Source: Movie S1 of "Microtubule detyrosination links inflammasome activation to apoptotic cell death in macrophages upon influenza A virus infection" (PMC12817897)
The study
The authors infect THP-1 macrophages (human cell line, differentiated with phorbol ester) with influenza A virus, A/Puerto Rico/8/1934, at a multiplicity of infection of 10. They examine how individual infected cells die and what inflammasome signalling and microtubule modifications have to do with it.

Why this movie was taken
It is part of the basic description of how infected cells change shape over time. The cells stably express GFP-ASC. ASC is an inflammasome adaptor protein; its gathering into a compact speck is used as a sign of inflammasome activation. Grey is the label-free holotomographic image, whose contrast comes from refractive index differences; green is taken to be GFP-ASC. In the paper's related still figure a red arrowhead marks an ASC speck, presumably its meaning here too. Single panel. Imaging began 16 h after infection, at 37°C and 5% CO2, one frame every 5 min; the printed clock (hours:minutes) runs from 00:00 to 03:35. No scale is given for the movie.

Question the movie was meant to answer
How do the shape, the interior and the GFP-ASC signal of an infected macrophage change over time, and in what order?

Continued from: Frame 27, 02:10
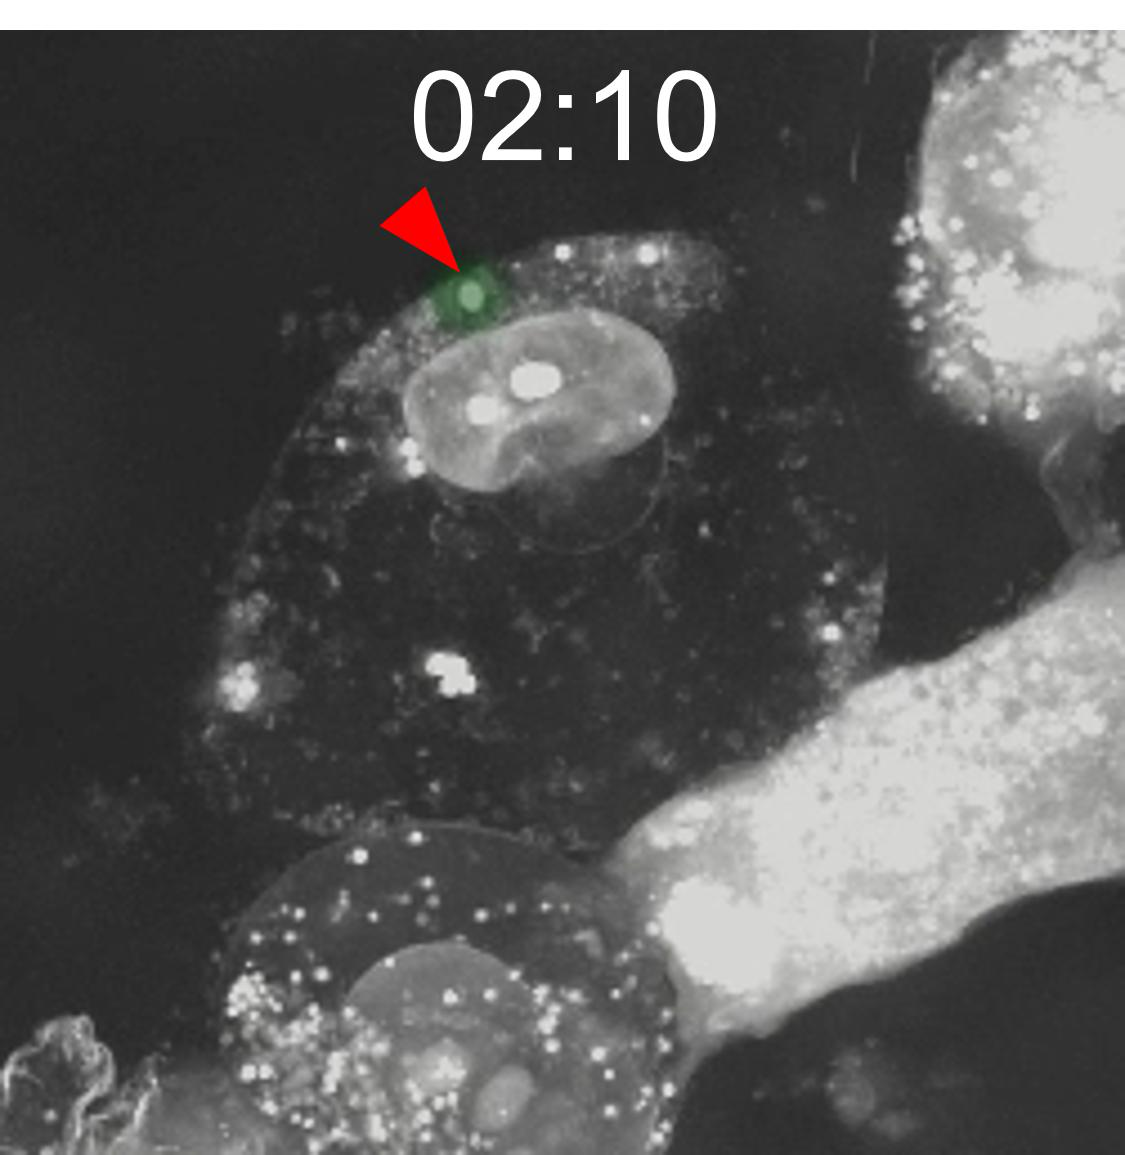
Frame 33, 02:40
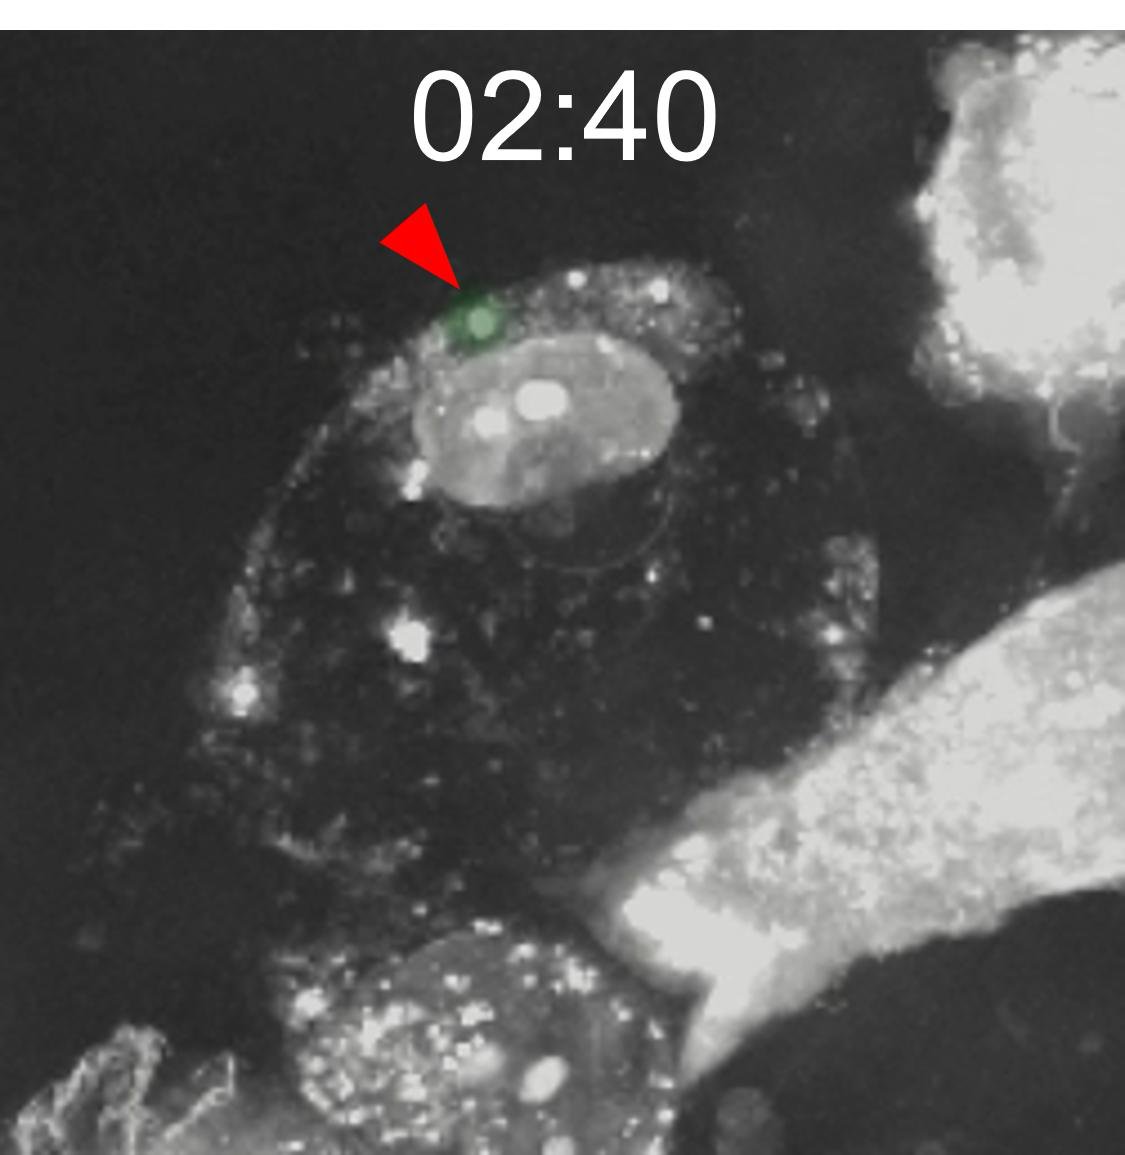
The second lysed macrophage now deflates, unlike the first. Its dome peaks at about 02:15, sinks sharply by 02:20 and then draws in more slowly, leaving granules crowded over a still visible nucleus and nucleolus. A larger membrane opening probably lets out the fluid that had inflated it. NINJ1 makes such openings in influenza-infected mouse macrophages, and cells without it stay ballooned [PMC12454662]. Contraction of residual cortex or partial volume recovery after repair is also possible, but the cell does not regain its earlier dense cytoplasm. It still shows no GFP-ASC focus in view, so its death pathway stays unresolved.

The first ghost answers the collapse at once: within the same 5 min its nucleus and ASC speck spring back together by more than half of their earlier displacement. This fits release of outside pressure and shows that the ghost is still elastic. The dent in its nucleus then becomes shallower, also as expected if pressure helped to make it, while the thin membrane below the nucleus persists. The granule cluster keeps wandering.

The third macrophage, on the other side of the ghost, reaches its densest state, and a strand joining it to the elongated neighbour thins out by 02:40. The elongated neighbour reverses its earlier broadening: its end narrows and forms a short process by 02:35. It thus retains a working cytoskeleton, without engulfing either corpse.

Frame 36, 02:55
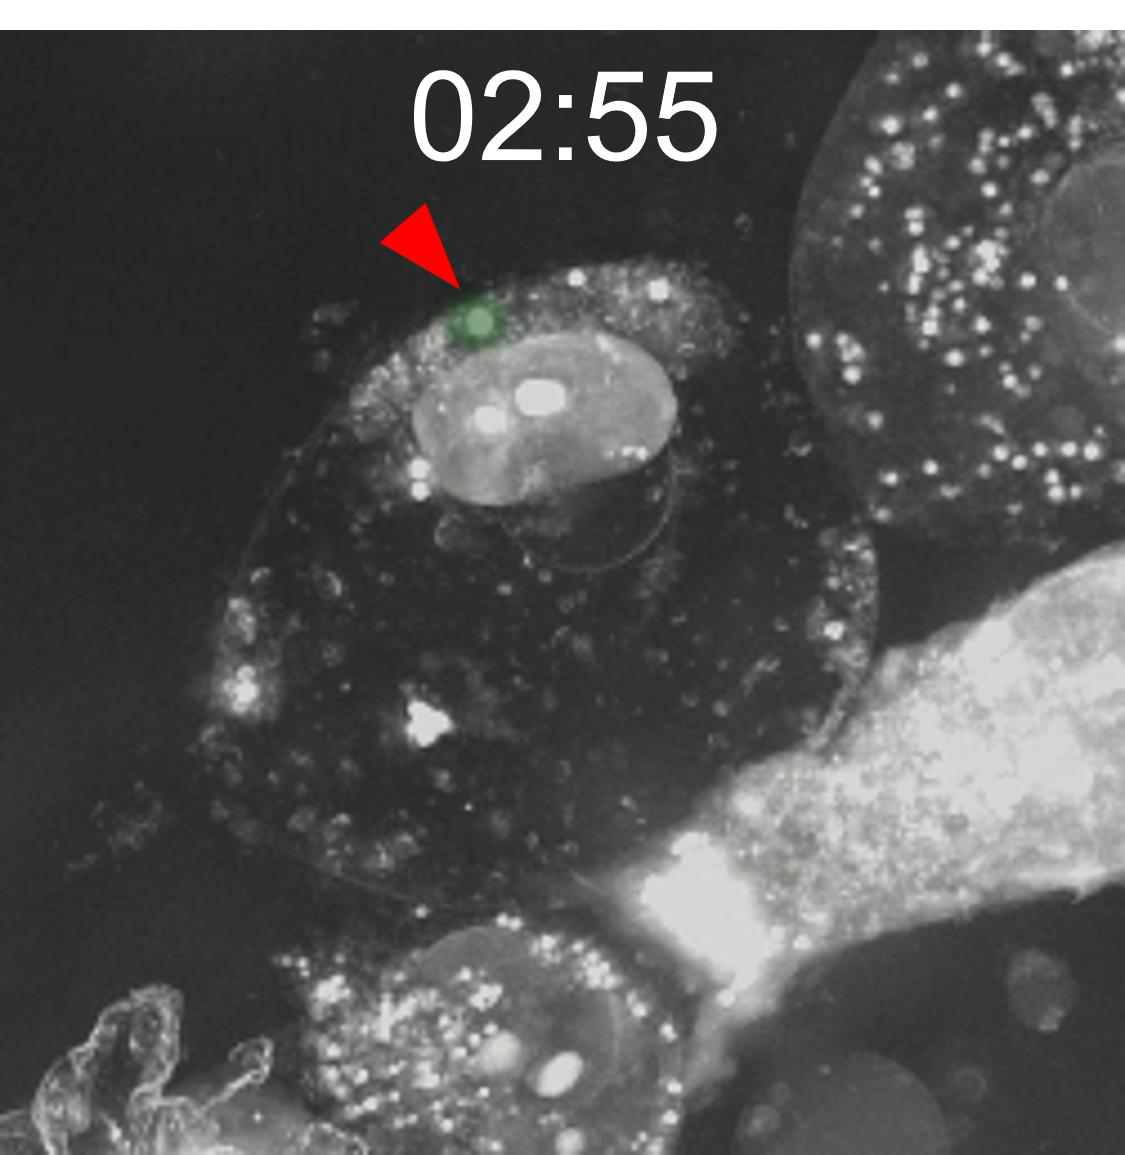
A third macrophage, beside the first ghost on the side away from the second, now loses its cytoplasmic density and balloons, after more than an hour of growing denser. At 02:40 it is compact; by 02:45 its surface is smoother, a rounded lobe bulges at its lower margin and a pale nuclear region with a nucleolus shows through. By 02:50 it is a broad, dilute dome with scattered refractile granules, probably lipid droplets. Expansion then slows, though the cytoplasm and nucleus keep paling to 02:55, so soluble material is probably still leaking out or being diluted. The second and third cells thus pass through a dense, compact state before they swell, whereas the first, speck-bearing cell thickened only slightly. I see no GFP-ASC focus in the third cell, but much of it lies outside the field, so pyroptosis and ASC-independent lysis both remain possible. Three deaths spread over about two hours suggest that each cell reaches its own threshold, despite the shared infection time.

The first ghost keeps its speck, nucleus and separated membrane. The elongated neighbour gathers its granules into a blunt, dense end and keeps only a thin, fainter process along the second corpse, still without a speck. It has been as dense as the dying cells for about two hours, so density alone does not announce imminent lysis. Pale, rounded bodies near it, one much larger and smooth-edged by 02:50, may be blebs, free vesicles or part of another swelling cell.

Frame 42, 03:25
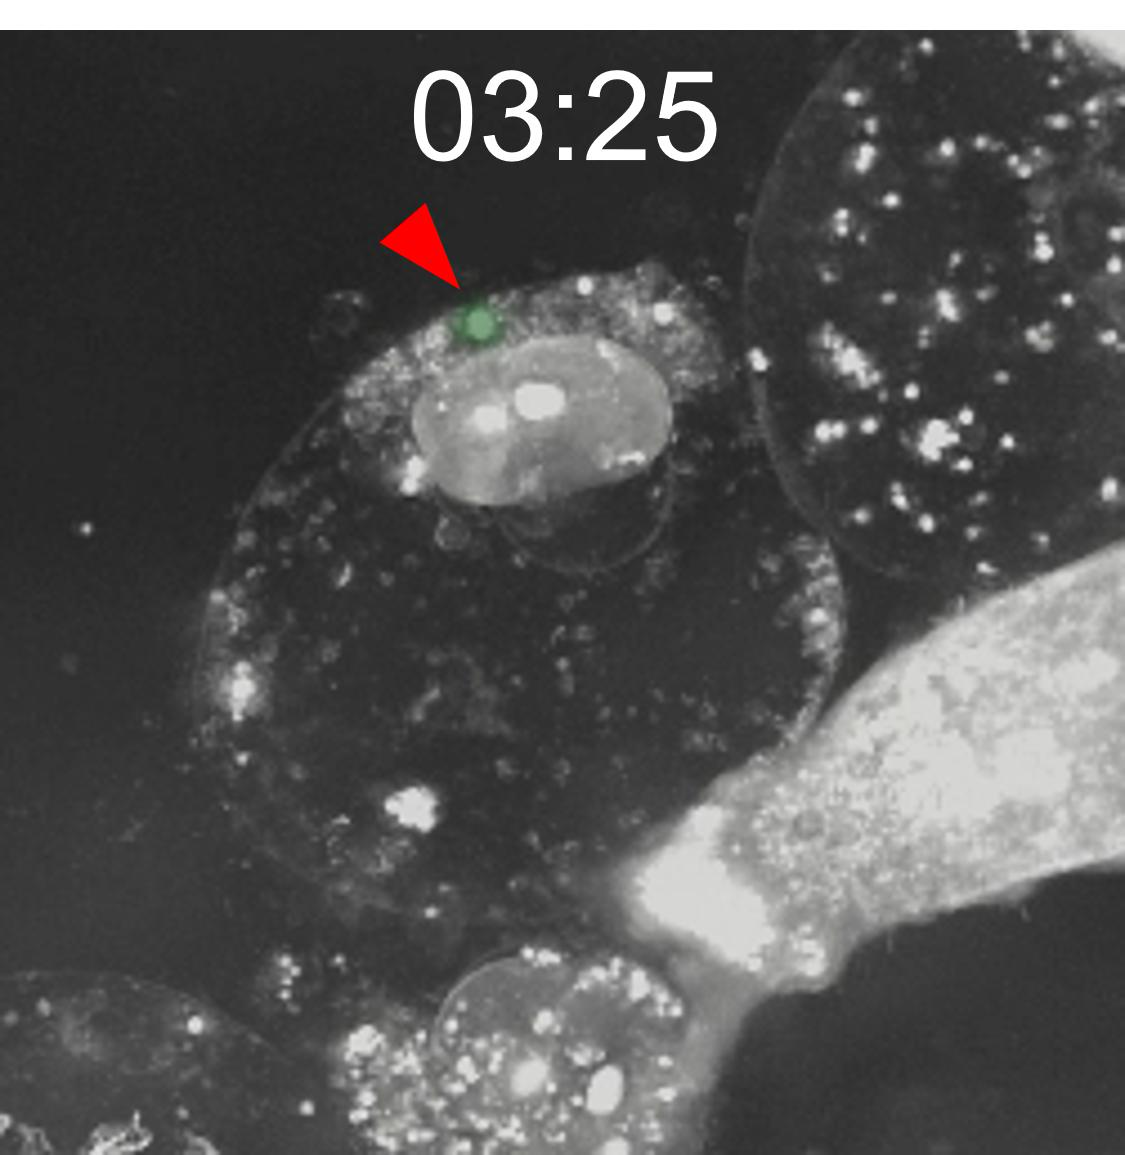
The third macrophage completes its conversion into a fluid-filled ghost: its cytoplasm falls to nearly the refractive index of the medium, and its nucleus fades from view by about 03:10, through dilution, displacement or a focus shift. Its boundary still expands slowly, and the first ghost's facing edge yields, carrying its attached granules inward, so the membrane still confines fluid. From about 03:05 its scattered granules gather into mobile clumps. Probably, once the cytoskeleton no longer holds them apart, lipid droplets collide and stick, which may also explain the first ghost's wandering cluster.

A neighbour beside the second corpse changes abruptly. Its tall membrane folds stand until 03:15; by 03:20 they are broken up and a pale dome has risen over them, and by 03:25 the dome has a smooth edge and holds scattered granules. The second corpse shifts away from it in the same step, so the dome probably pushes. This resembles the earlier lyses, though a large bleb could look alike. A thin rim also appears around a pale dome over the second corpse's nucleus, possibly a separated nuclear envelope.

The first ghost's speck holds its place, but its fluorescent halo narrows, to about two-thirds of its width at 01:40. Bleaching, loss of loosely bound ASC or sharper focus could explain this. The elongated neighbour stays dense and reshapes its lower margin, without a speck. The pale bodies near it disappear by 03:20, making blebs or drifting vesicles likelier than a swelling cell.

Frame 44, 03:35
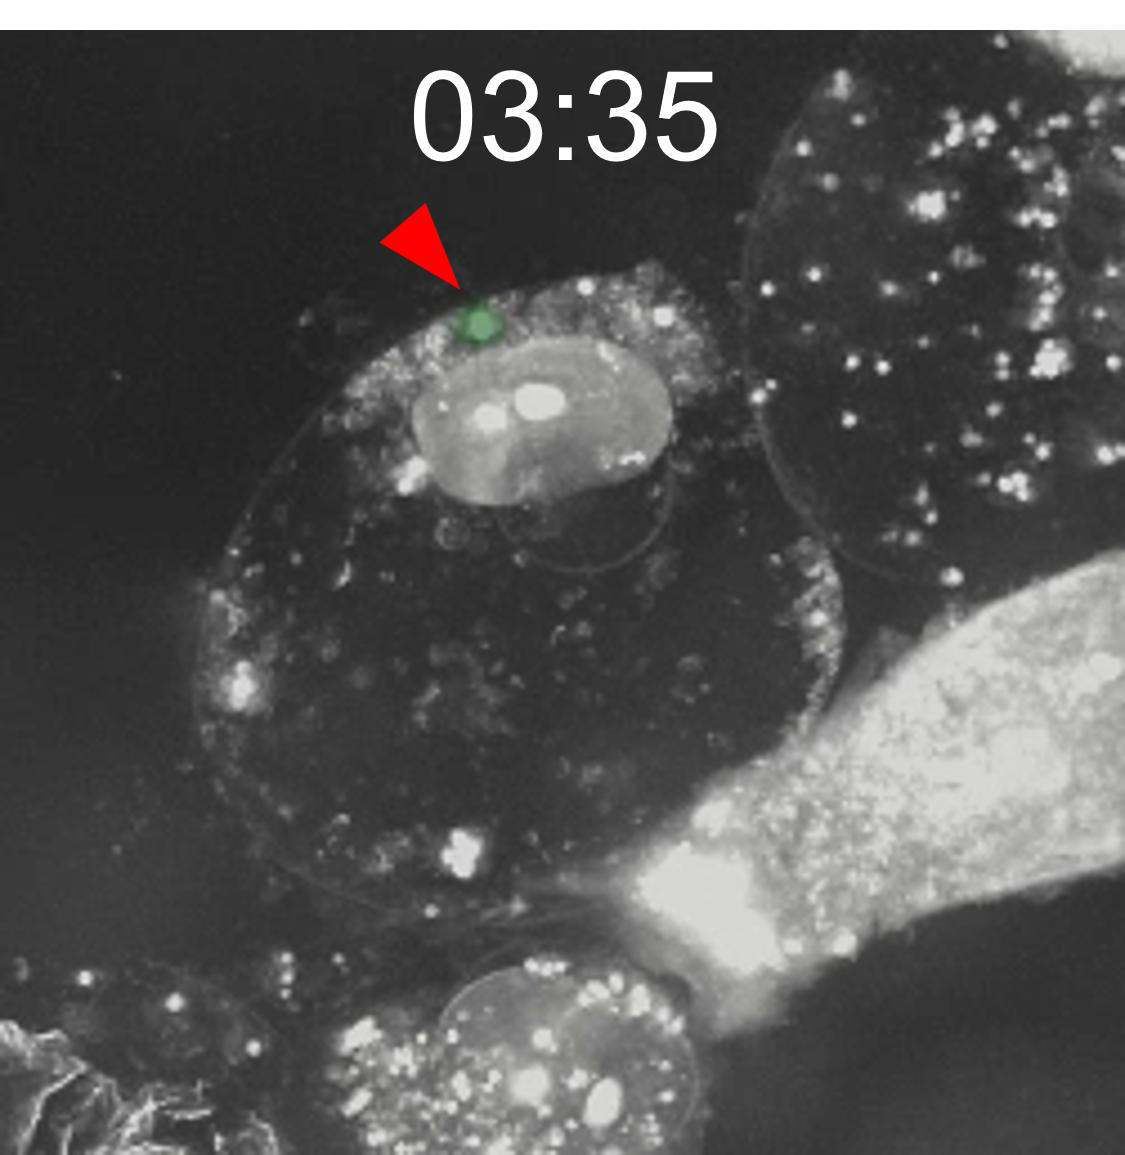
The dead cells have settled into slow decay, while the elongated neighbour still controls its shape. Over this interval it withdraws the process lying along the second corpse, exposing that corpse's smooth edge. By 03:35 thin strands trail from its dense end between the two corpses, probably retraction fibres, and small folds rise on its opposite margin. It still shows no speck.

The pale dome beside the second corpse sinks back from its 03:25 peak. Its outline is blurred at 03:30 and only faintly traceable at 03:35, its bright granules keep changing place, and the broken membrane folds below it come back into view. The second corpse stays where it was shifted. Rise, spread of loose granules and partial collapse within 15 min look like the second cell's lysis and deflation, so a fourth lysis is now likely, though the cell lies mostly outside the field and a large retracting bleb is not excluded. No GFP-ASC focus appears there.

The third ghost's granules rearrange at every time point inside a nearly fixed membrane, and the first ghost's cluster keeps drifting, yet its nucleus and speck hold position while the speck's halo narrows a little more. For that first cell, the order is retraction, visible ASC assembly, swelling and cytoplasmic loss within about 10 min, then more than two hours as an intact-looking ghost.

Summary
Macrophages detect infection with cytosolic sensors; in an inflammasome response, ASC polymerises into a speck that activates caspase-1, and gasdermin D pores can then lyse the cell. Here the central macrophage starts flat and spread (00:00), retracts by 00:30, and shows a first visible GFP-ASC focus at 00:50. By 00:55 its surface threads are largely gone and pale membrane domes lift off; by 01:00 its cytoplasm is strongly diluted. The speck sharpens and sits beside the nucleus by 01:10. From then to 03:35 the cell persists as a swollen, membrane-bounded ghost with a smaller, unfragmented nucleus. This fits pyroptosis, although no marker here reports caspase-1 or gasdermin D. A second macrophage swells at 02:00 and deflates from 02:20; a third swells from 02:45 and stays inflated; a fourth probably lyses at about 03:20. None shows a speck in view. The second and third first become compact and very dense, which the first does only slightly. The elongated neighbour becomes as dense, yet remains motile and speck-free throughout.

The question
The movie answers it partly. For the central cell the order is clear: retraction and slight thickening (00:00–00:30), visible ASC focus (00:50), loss of surface threads, rounded granules and first swelling (00:55), ballooning with cytoplasmic loss (01:00), then a long-lived ghost whose nucleus condenses (from 01:10). The speck stays in place to 03:35, but its fluorescent halo narrows from about 01:40. The speck thus precedes visible swelling by about one 5-min step. Limits remain: only one cell shows the full sequence; sampling and invisible diffuse GFP-ASC leave the onset of assembly uncertain, and speckless neighbours may express too little reporter or hide a speck outside the field. Order does not prove cause: MLKL can promote NLRP3 activation in influenza-infected macrophages [PMC10127685]. In the study's other movie, a cell marked for a speck stays unlysed for more than five hours and then condenses with beaded protrusions, so a speck need not bring quick lysis.

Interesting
1. The first ghost stays inflated for over two hours, whereas the second cell's dome collapses within about 20 min. This is clear to see, but the cause is a guess: different extents of NINJ1-dependent rupture. Influenza-infected mouse macrophages without NINJ1 stay ballooned [PMC12454662]. Following dextrans of several sizes per cell, with and without NINJ1 knockout or glycine, would test it.

2. A thin membrane bows out below the first cell's nucleus by 01:35, is a complete arc by 01:45 and persists to 03:35. It may be nuclear envelope lifting off chromatin, with moderate confidence; a vacuole pressed against the nucleus could look similar. The nuclear dent beside it came later, while the second cell pushed (02:00–02:15), and eased after that cell collapsed, so it was probably partly mechanical. Lamin, lamin B receptor and DNA labels would distinguish them.

3. The speck keeps its place beside the nucleus while a granule cluster roams, and when the swelling second cell pushes the ghost, speck and nucleus move and spring back together. This suggests anchoring, perhaps by vimentin or modified, stable microtubules; confidence is moderate, since the speck could simply be wedged between nucleus and membrane. Imaging vimentin and acetylated tubulin, then disrupting each after lysis, would test this.

